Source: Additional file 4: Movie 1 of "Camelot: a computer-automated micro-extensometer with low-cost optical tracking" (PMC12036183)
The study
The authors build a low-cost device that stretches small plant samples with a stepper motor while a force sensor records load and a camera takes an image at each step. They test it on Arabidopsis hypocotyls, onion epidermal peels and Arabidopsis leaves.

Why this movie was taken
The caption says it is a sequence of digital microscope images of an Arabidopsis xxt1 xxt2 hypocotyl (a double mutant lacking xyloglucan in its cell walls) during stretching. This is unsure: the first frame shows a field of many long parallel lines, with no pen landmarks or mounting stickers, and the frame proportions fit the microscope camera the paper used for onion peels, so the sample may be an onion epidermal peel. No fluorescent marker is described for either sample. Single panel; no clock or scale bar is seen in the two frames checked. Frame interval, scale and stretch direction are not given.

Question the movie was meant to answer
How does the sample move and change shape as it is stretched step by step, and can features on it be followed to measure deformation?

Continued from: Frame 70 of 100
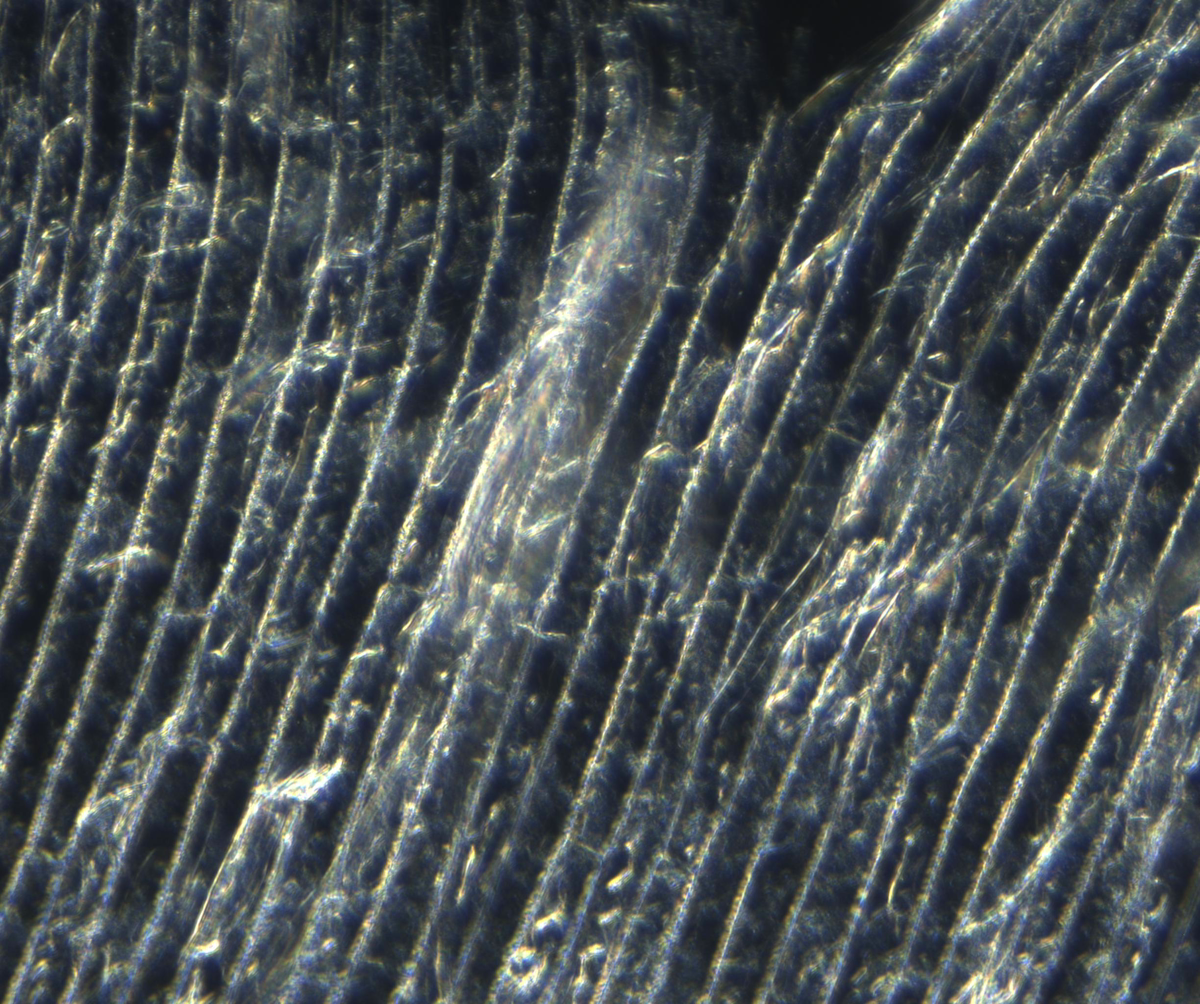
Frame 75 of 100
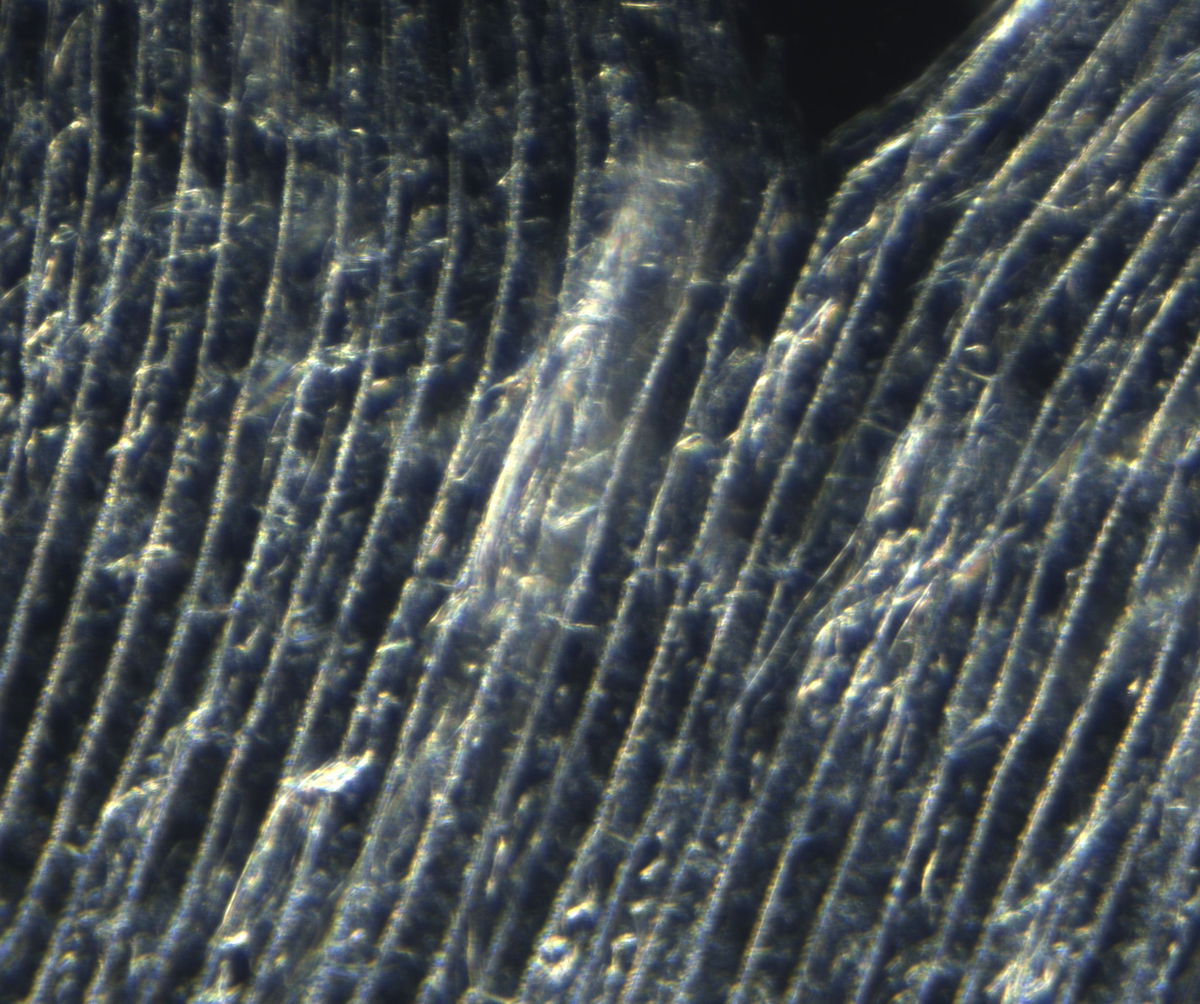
The tear along the files keeps opening, and the epidermis beside it appears to be losing its share of the load. Next to the wedge, trailing-side landmarks creep only about a sixth of a cell width and their files do not widen, while the leading margin moves about a whole width. Displacement there goes into opening the notch and swinging the files apart.

A free edge cannot pass tension across the gap, so stress should shift to intact wall ahead of the tip. The cells there respond as expected: toward the opposite ends of the files, leading-side landmarks travel about half as far again as trailing ones, and the joined cells widen by just over 1% at the far end and about 2% nearer the tip. That is faster than anything those same parts of the files showed before. The dark notch reaches deeper, and a side wall near it loses roughly another cell width of visible length. Some of that loss may be tissue sagging out of focus, because a dim strip remains beside the tip.

Landmarks also draw together along the files by nearly 2% on both flanks, consistent with contraction or with buckling near the notch. Farther away, files remain joined; whether junctions or cell faces are failing is still unresolved.

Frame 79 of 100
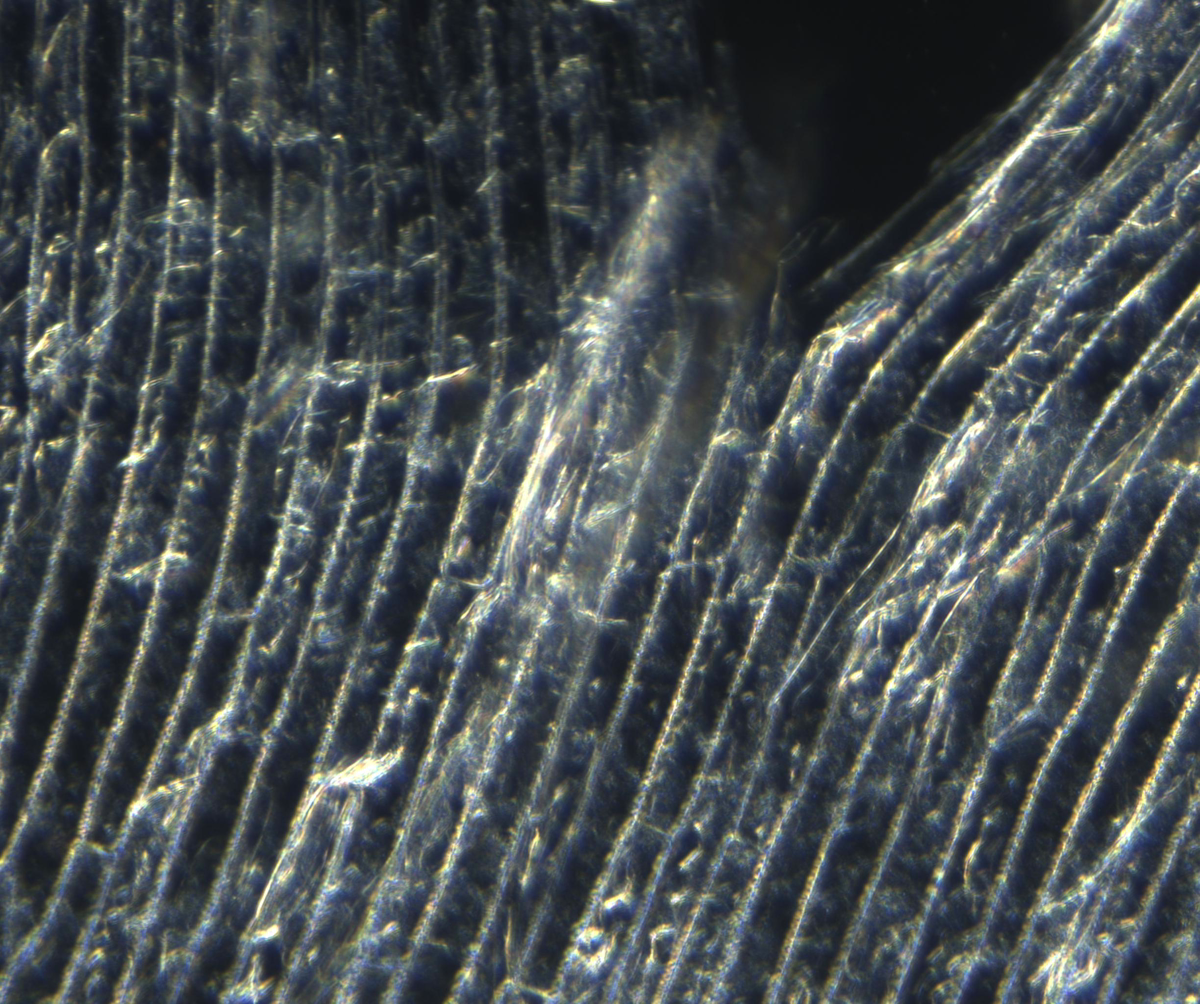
The tear is running deeper along the files, and the wall on its trailing side now recoils instead of merely lagging. Beside the notch, trailing-side walls move back by up to about half a cell width, while the leading margin swings forward a full width or more. Several trailing files there also narrow together, by perhaps 5-10%, as expected if cut wall has lost its tension and part of its earlier stretch was elastic. Buckling or tilt could add to this narrowing.

The dark tip advances progressively by about two cell widths along the files. A side wall that stood beside it is reduced to a faint, curled remnant, and thin strands run beside the leading margin, so wall material probably splits roughly lengthwise; junction failure and splitting of cell faces both remain possible.

Beyond the tip, trailing landmarks still move forward and leading ones move farther, with end walls intact. This bridge of joined cells must carry load diverted around the gap, which would keep driving the tear.

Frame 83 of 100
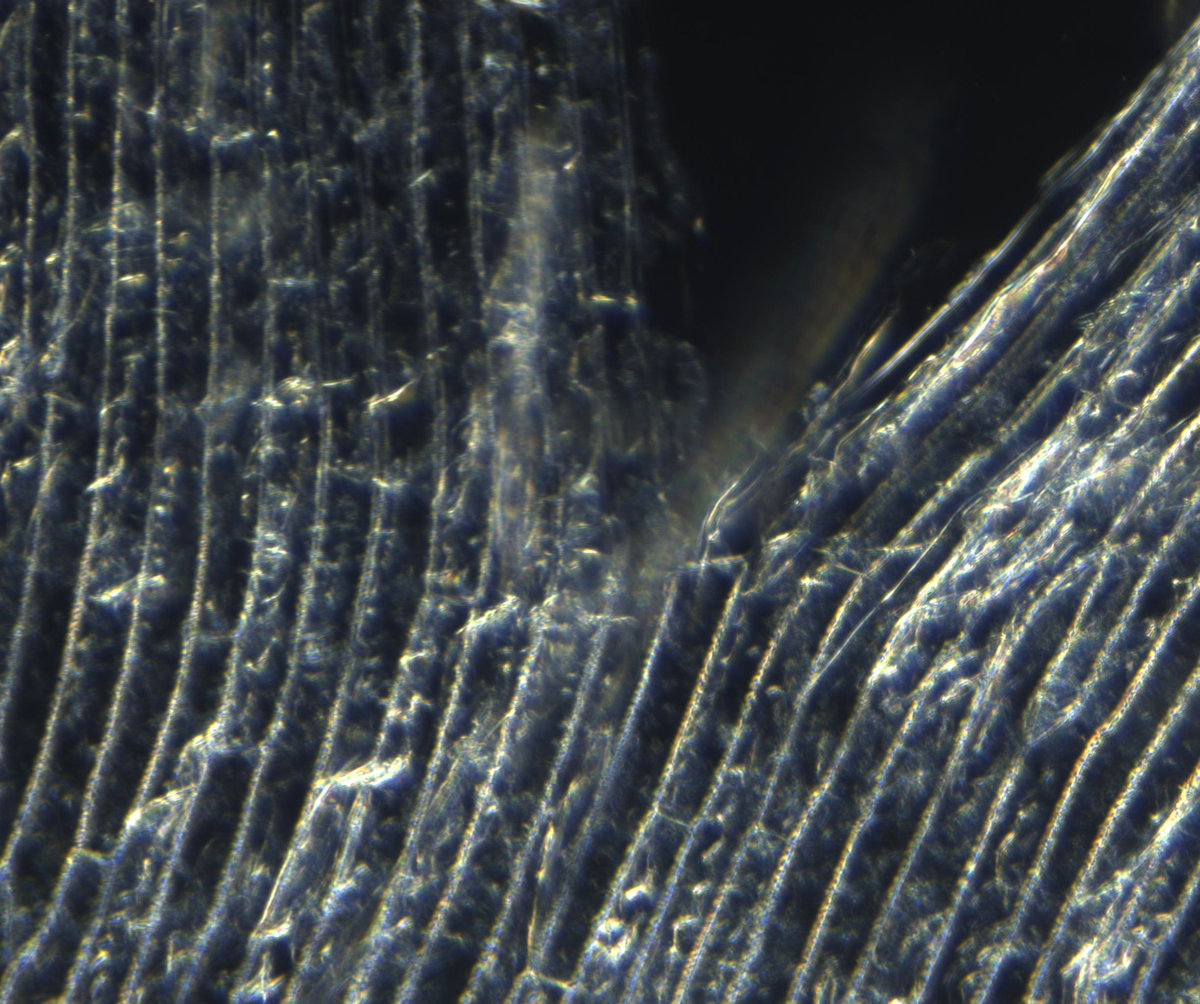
The tear advances in a burst, releasing elastic energy stored in the stretched wall. Little changes through frame 80; by frame 81 the trailing margin has jumped back by about one cell width, followed by smaller moves. Along the cut, trailing files straighten and recoil by one to one and a half widths in total, and narrow by roughly 5%. The frayed ridge among them swings nearly parallel to the files, as expected once the sideways pull is gone.

The tip runs about four cell widths along the files to a short end wall that remains intact. Just before it, a standing side wall peels onto the leading margin, so the crack has probably shifted toward trailing files while mostly following their length. The end wall may be slowing it, but I can't yet say so. A blurred strand in the gap is probably loose wall at another depth.

Leading files crowd and tilt along the edge. Beyond the tip, the joined cells shift little as a whole, but their two flanks are drawn apart, so the bridge widens by about 3-5% across its files. That is much faster than before the tear, as expected if intact wall ahead of the tip inherits the load the cut files have dropped.

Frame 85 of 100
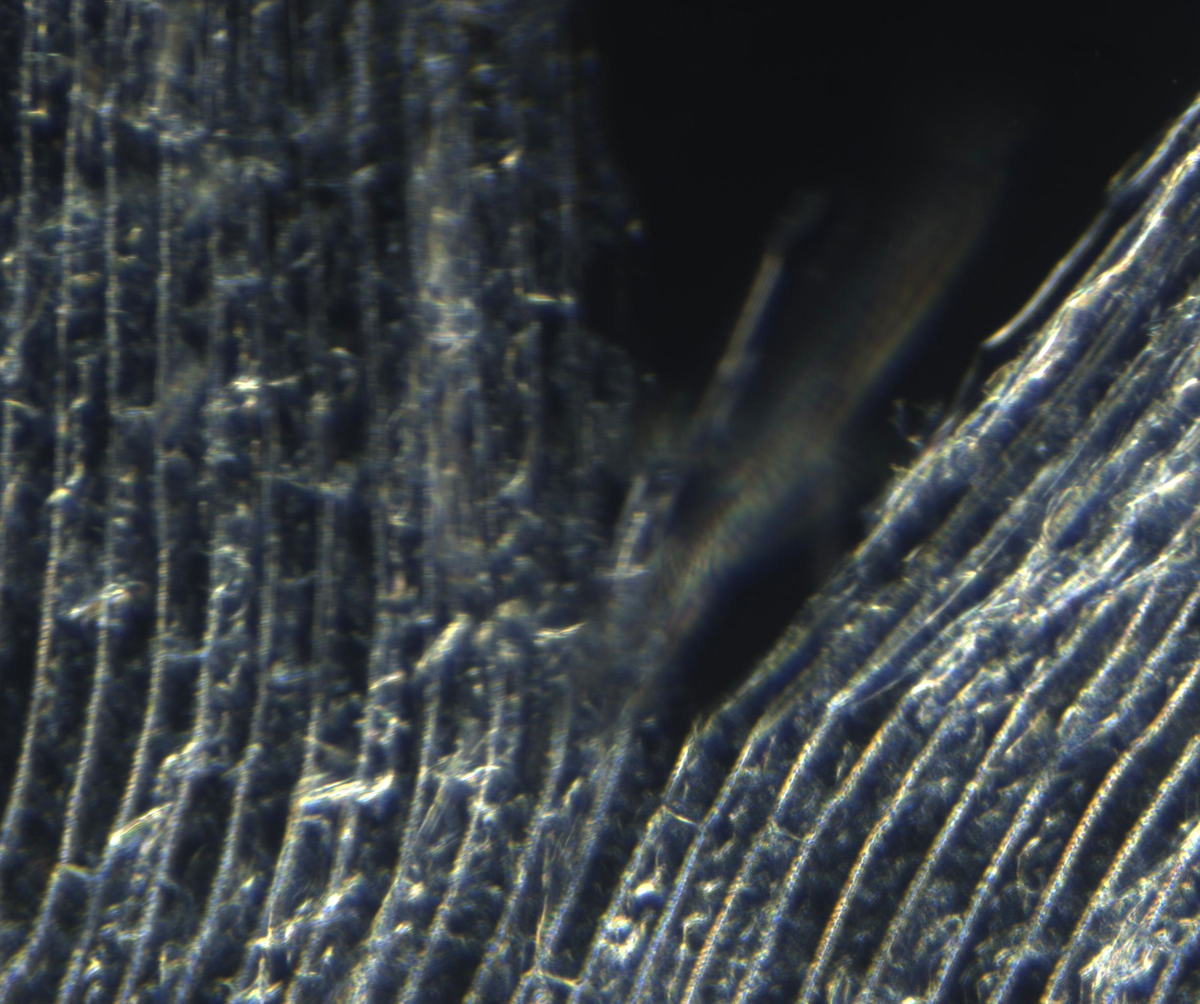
The tear breaks past the short end wall that I thought might be slowing it. That wall no longer spans the gap by frame 84, and by frame 85 the tip lies about three cell widths further along the files. Its two neighbouring side walls now sit on opposite margins, so the crack probably split the cell face between them, which favours cell-face failure over junction failure here. A short bright piece, probably the end wall itself, stays with the trailing side.

Thin wall strips seem to bridge the crack briefly. At frame 84 a blurred strand reaches toward the leading margin; by frame 85 a free-standing strip remains beside the trailing edge and a blunt-ended strand lies on the leading one. They probably snapped or peeled apart, though depth blur hides the break.

Trailing files recoil by slightly over one cell width in two steps, the second larger, while leading files swing away and crowd along their edge. Beyond the tip the joined cells hardly travel as a whole, but their trailing flank slips back while the leading flank goes forward, stretching them across the files by another 3-4% in two frames. The shrinking bridge is therefore straining hard while the notch opens.

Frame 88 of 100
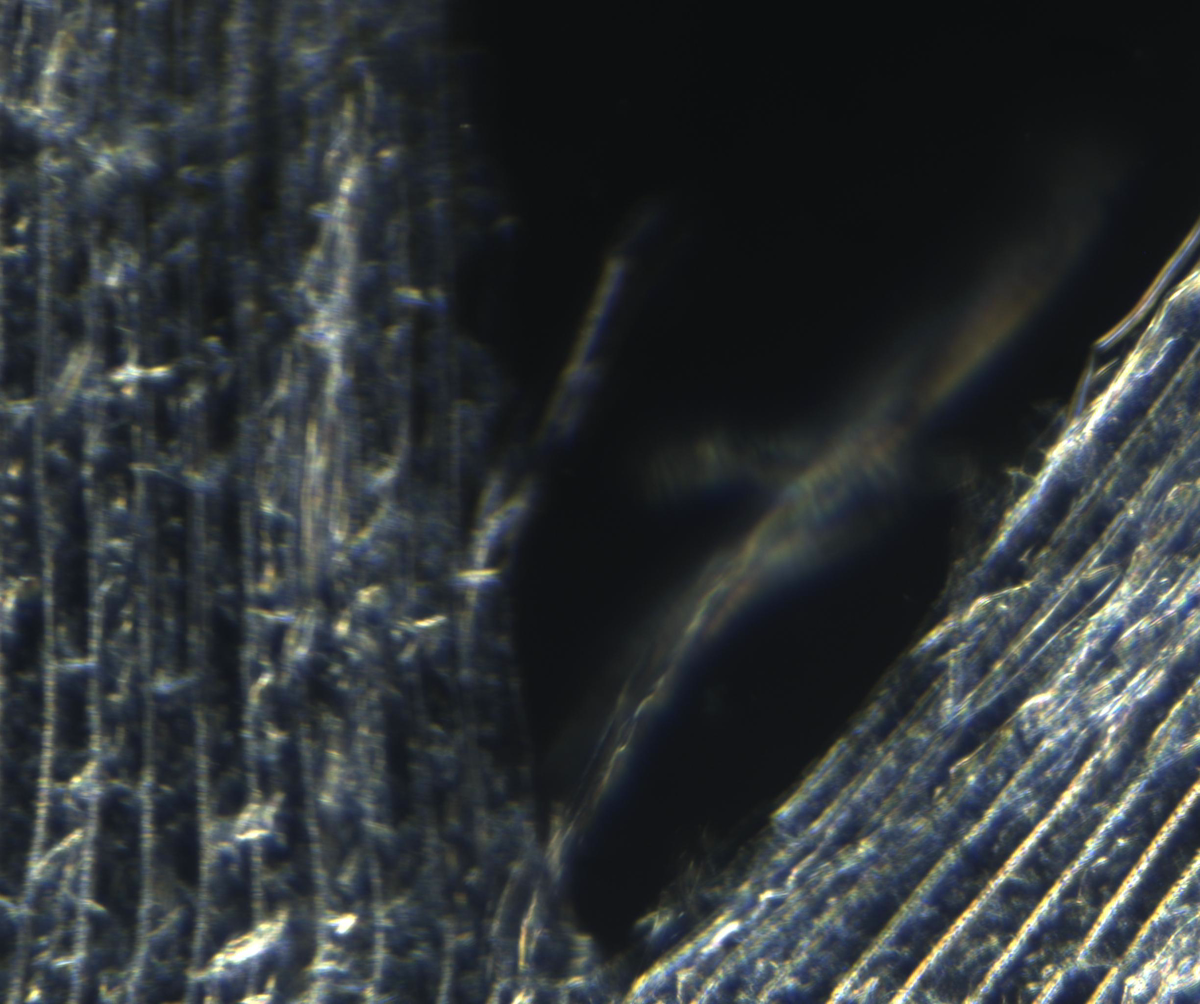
The tear has almost consumed the bridge of joined epidermis in view, and its two sides now behave as mechanically separate sheets. The tip gains about four cell widths along the files, most quickly between frames 87 and 88. In frame 87 the leading tissue is smeared along the travel axis while the trailing tissue stays sharp, so motor motion probably reaches only the leading side.

The leading margin moves about two cell widths in total, several times faster than the steps seen before the tear, so the leading sheet is probably springing back toward its own grip too. Trailing files recoil in growing steps, about half a width, then three-quarters, then more than a whole one. Files cut during this interval straighten and narrow by 7-8%, while those freed earlier narrow by only 2-3%. That fits wall giving back most of its stored elastic stretch when it is first cut, though curling could add to the narrowing. Recoil now reaches files that stayed joined before.

The blurred strand resolves into fine walls rooted on the trailing margin near the tip, with its root farther along the files than before. It is probably a wall sliver peeling as the crack passes. A second strand crosses it and looks detached from the trailing edge by frame 88; how much load either carries can't be judged here.

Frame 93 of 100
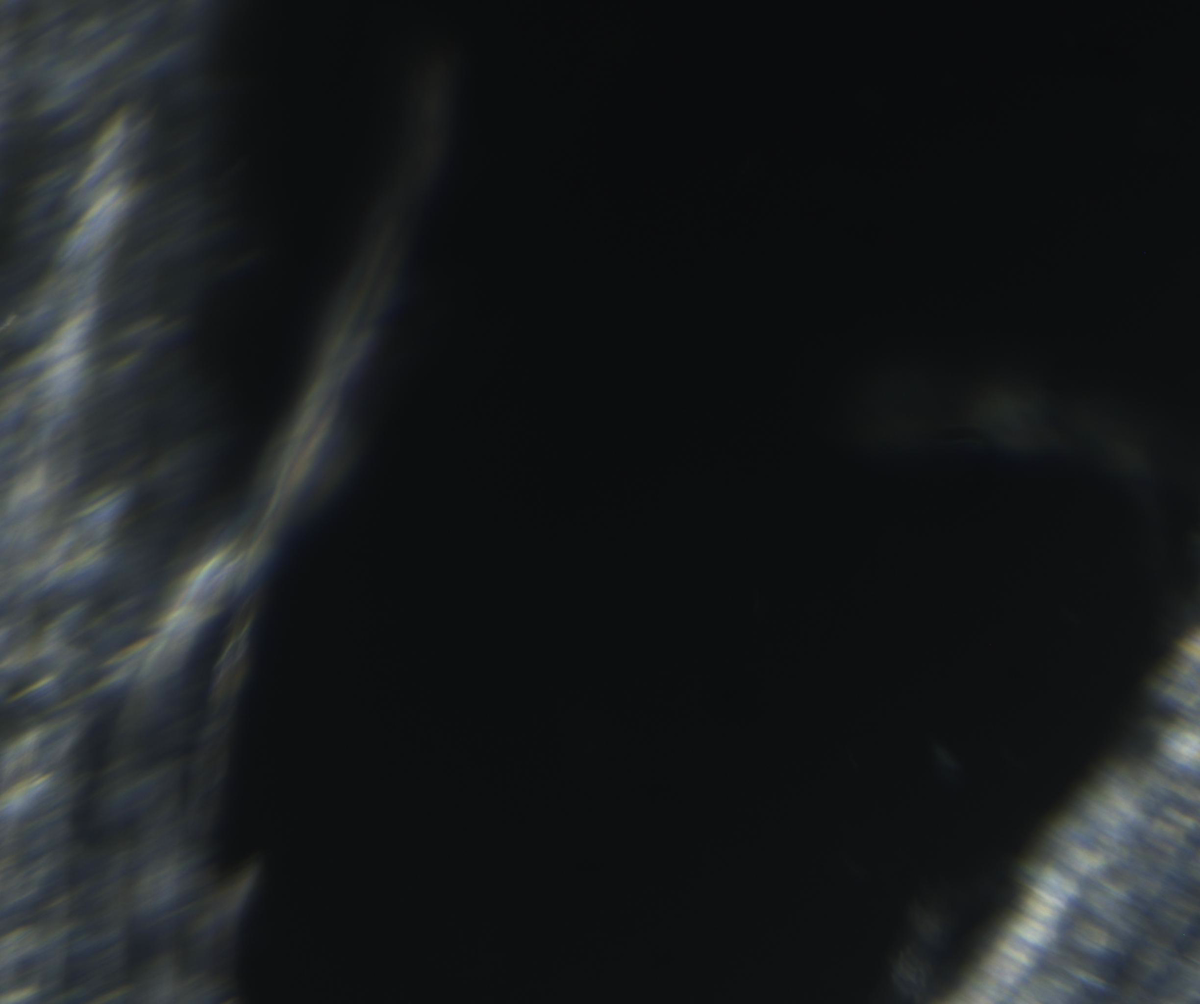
The two sheets of epidermis are now separated throughout the view. The crack tip leaves the field by frame 89, so any bridge still joining them lies beyond it.

A peeled wall sliver rooted on the trailing margin is drawn toward the leading sheet at frames 89-90, while its root shifts farther along the files. By frame 91 it has sprung back beside the trailing edge, and the second strand stays with the leading margin. The sliver was therefore probably under some tension, stuck to or caught on the opposite side. Whether it snapped, peeled or slipped free isn't visible.

Trailing files recoil about three cell widths through frame 92, in uneven steps, then more than two further at frame 93, when both sheets are smeared in motion. That fits the last connection failing out of view and releasing stored elastic stretch, although a jolt to the sample could also smear both. From here, the distance between the margins measures grip separation and recoil, no longer wall strain.

